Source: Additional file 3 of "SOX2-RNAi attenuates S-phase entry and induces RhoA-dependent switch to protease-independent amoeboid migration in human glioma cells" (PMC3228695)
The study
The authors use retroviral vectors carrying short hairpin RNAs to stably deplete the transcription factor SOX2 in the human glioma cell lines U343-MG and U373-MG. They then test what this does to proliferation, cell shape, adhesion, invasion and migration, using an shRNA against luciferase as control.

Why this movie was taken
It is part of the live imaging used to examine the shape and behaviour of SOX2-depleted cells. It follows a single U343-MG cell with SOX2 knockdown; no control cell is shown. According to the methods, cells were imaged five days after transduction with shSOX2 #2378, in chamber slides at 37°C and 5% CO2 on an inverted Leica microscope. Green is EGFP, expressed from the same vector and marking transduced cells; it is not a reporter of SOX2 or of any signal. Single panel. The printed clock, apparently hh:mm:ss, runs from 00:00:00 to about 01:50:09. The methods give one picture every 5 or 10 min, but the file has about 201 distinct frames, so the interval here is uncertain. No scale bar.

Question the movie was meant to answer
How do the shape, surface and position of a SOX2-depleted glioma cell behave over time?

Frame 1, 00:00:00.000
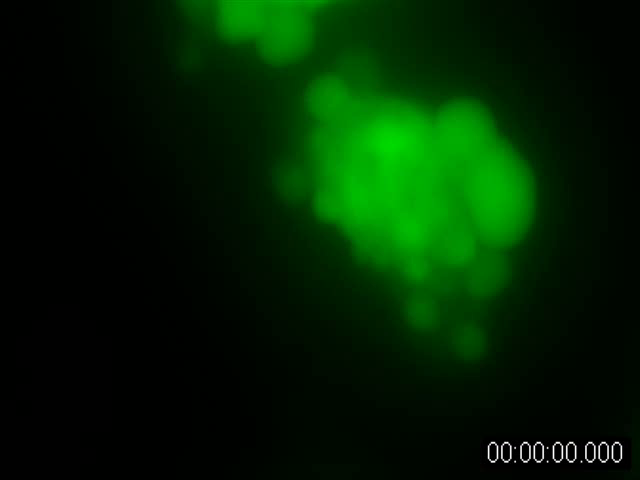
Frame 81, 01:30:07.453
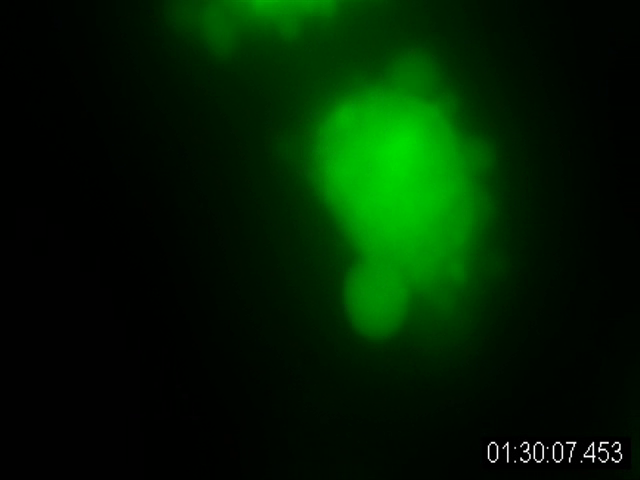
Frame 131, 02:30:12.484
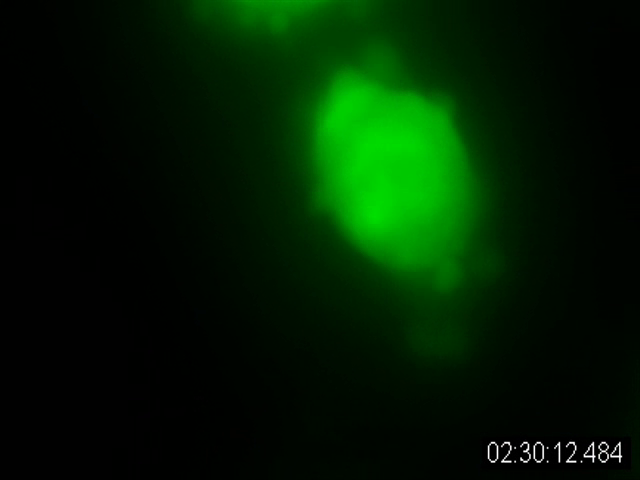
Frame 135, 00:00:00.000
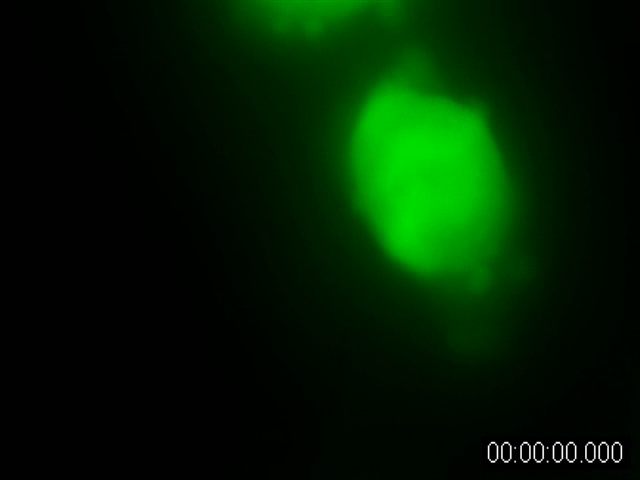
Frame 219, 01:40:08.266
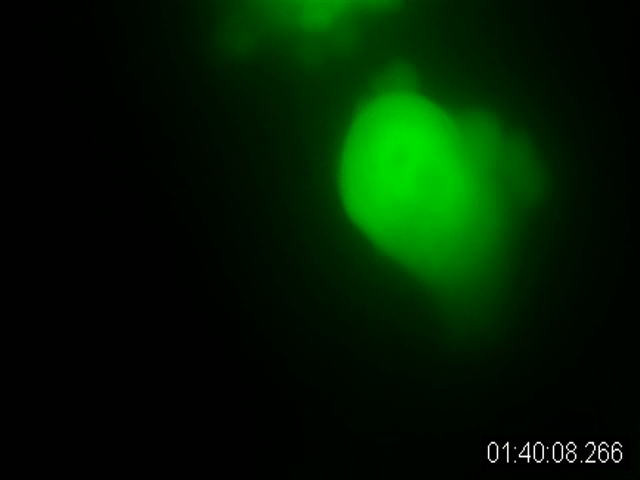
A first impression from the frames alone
One cell passes through three modes in order: many blebs, smooth sphere, then an elongated body with a bulb. Seen: the cell is covered in lobes at first. It then makes fewer, isolated blebs and becomes a smooth oval for hours (about frames 343-487), before lengthening, notching and ending as a long body joined by a neck to a bulb. The background treats the cell as one condition and does not mention a sequence. Known: raising or lowering contractility and adhesion can switch cells between blebbing and polarised amoeboid forms. Inference: this cell may move spontaneously between cortical states, with the smooth phase acting as a reset from which it breaks symmetry. One cell and no control mean the sequence could be chance or recovery from stress.

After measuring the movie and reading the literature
Blebbing glioma cell rounds up, then crawls
One SOX2-depleted glioma cell first bubbles all over, then becomes a nearly smooth ball for hours, then stretches and wriggles; the sequence is real in this cell, but the paper already describes it and illustrates its stages in Figure 6.

What cannot be tested comes first. No control movie is supplied and EGFP is a filler, so neither the role of SOX2 nor the state of the cortex can be checked in these movies. The count of other cells goes against a fixed sequence: in Additional file 2, of ten cells followed by eye, four lose their blebs and round up, five stay blebby, and one goes from spread to blebs to a large-lobed body; none clearly completes blebs, sphere and lasting elongation.

In the one cell of this movie the observation holds. It starts as a cluster of blebs, loses them over hours, remains a nearly smooth oval for hours, then stretches, bends and ends as a body joined by a neck to a bulb. The file holds 76 different images at 10 min spacing in five clock runs, about 12.5 h plus unknown gaps. Lobes fall from 6.75 per image to 1.9 and then 0.05. Outline solidity rises from 0.955 to 0.992; aspect ratio falls to 1.21 and climbs to 1.91; centroid steps rise about threefold at the end, partly through shape change. Blurring the early images to an edge softer than that of the smooth phase still leaves 5.2 lobes, so uniform blur is not the cause. The focal plane did change near frame 269, and faint lobes appear at frames 287-329 and about 401, so 'nearly bleb-free' is the correct wording; short-lived blebs would be missed.

Other movies also show exceptions. In Additional file 6 a smooth cell is blebbed by the next image, before the ROCK inhibitor, though focus or exposure may have changed too. The cell in Additional file 4 elongates and then becomes compact again.

The source paper reports the sequence. Its text says cells form larger protrusions, become fully rounded, then 'started to stretch and performed worm-like movements', citing this movie; Figure 6c-e shows the stages; the movie's legend names the transition. The authors connect blebbing with RhoA and ROCK in the population. The nearest outside result I opened is the stochastic switch of blebbing zebrafish cells to a polarised bulb-bearing form (PMC4328143).

What is left is the idea that the smooth phase is a reset needed to break symmetry. The movies show order in one cell, not need, and the S2 count argues against a general order. I conclude: real observation, already in the source paper; cortical-state reading plausible but inferred; reset untested and unlikely as a rule.

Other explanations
1. Smooth phase as a required 'reset' for breaking symmetry: about 5%. For: rounding precedes lengthening in the main cell, and S4 starts smooth. Against: 0 of 10 S2 cells clearly go blebs, sphere, elongated; F reaches a large-lobed body without an evident smooth sphere. Needed tests, not possible here: cortex and myosin reporters, perturbing the smooth phase.

2. Spontaneous switching with no fixed order: about 35%, compatible with the movie being a described case. For: 5 of 10 non-responders, the S6 reversal, S4 re-compaction. Against: the 4 S2 cells that change all change in the same direction.

3. Detachment or imaging stress unrelated to SOX2: about 25%, overlapping. For: no control movie. Against: about 25-35% blebbing with shSOX2 versus about 5% with shLuc (read from Fig 2b); authors report that analysed shLuc cells lacked such changes, which I cannot check.

4. Focus artefact for the whole sequence: about 3% after the blur test; blebs hidden at the lower plane after frame 269 remain possible.

5. Dying cell: about 7%. Against: it is active at the end, and no caspase-3 cleavage (Fig 3d). For: sub-G1 bars look somewhat higher with shSOX2 (roughly 6-9% versus 3%, read from Fig 3a), though the paper calls this no increase; population data do not settle one cell.

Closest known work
PMC3228695 (source, opened): nearest. Same movie and same sequence. Not in it: numbers for the phases, a count of cells, or a reset.

PMC4328143 (opened, passages): blebbing zebrafish progenitors switch stochastically and reversibly to a polarised bulb-bearing form as contractility rises, with a symmetry-breaking model. Differs: zebrafish cells, serum/LPA or confinement, bulb leads, no hours-long smooth phase in the passages read.

PMC5906457 (opened, passages): Src inhibition makes melanoma cells de-adhere and bleb; high Src in collagen gives rounded and elongated forms. Differs: drug and population study, no ordered single-cell sequence in the passages read.

PMC4522647, PMC8253594, PMC9337749: search abstracts only.

Left as new: only the measured phases for one cell and the 4-of-10 tally, which are description, not a discovery.

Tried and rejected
Spliced or repeated frames as the cause: repeats are real (76 unique images) but the transitions lie within clock runs. Uniform defocus: fails the blur test. LoG peak count: unspecific, 5-7 peaks even in smooth frames, not used. My earlier 7-cell S2 tally (4 of 7) was a partial sample; extended to 10 cells it became 4 of 10, which weakened the claim. The 10 are the cells that could be followed, chosen and scored by eye; dim and edge cells were left out. Bulb as leading protrusion: in the last run the body shifts left while the bulb stays at upper right, so it trails here, unlike the caption; one cell, side issue.

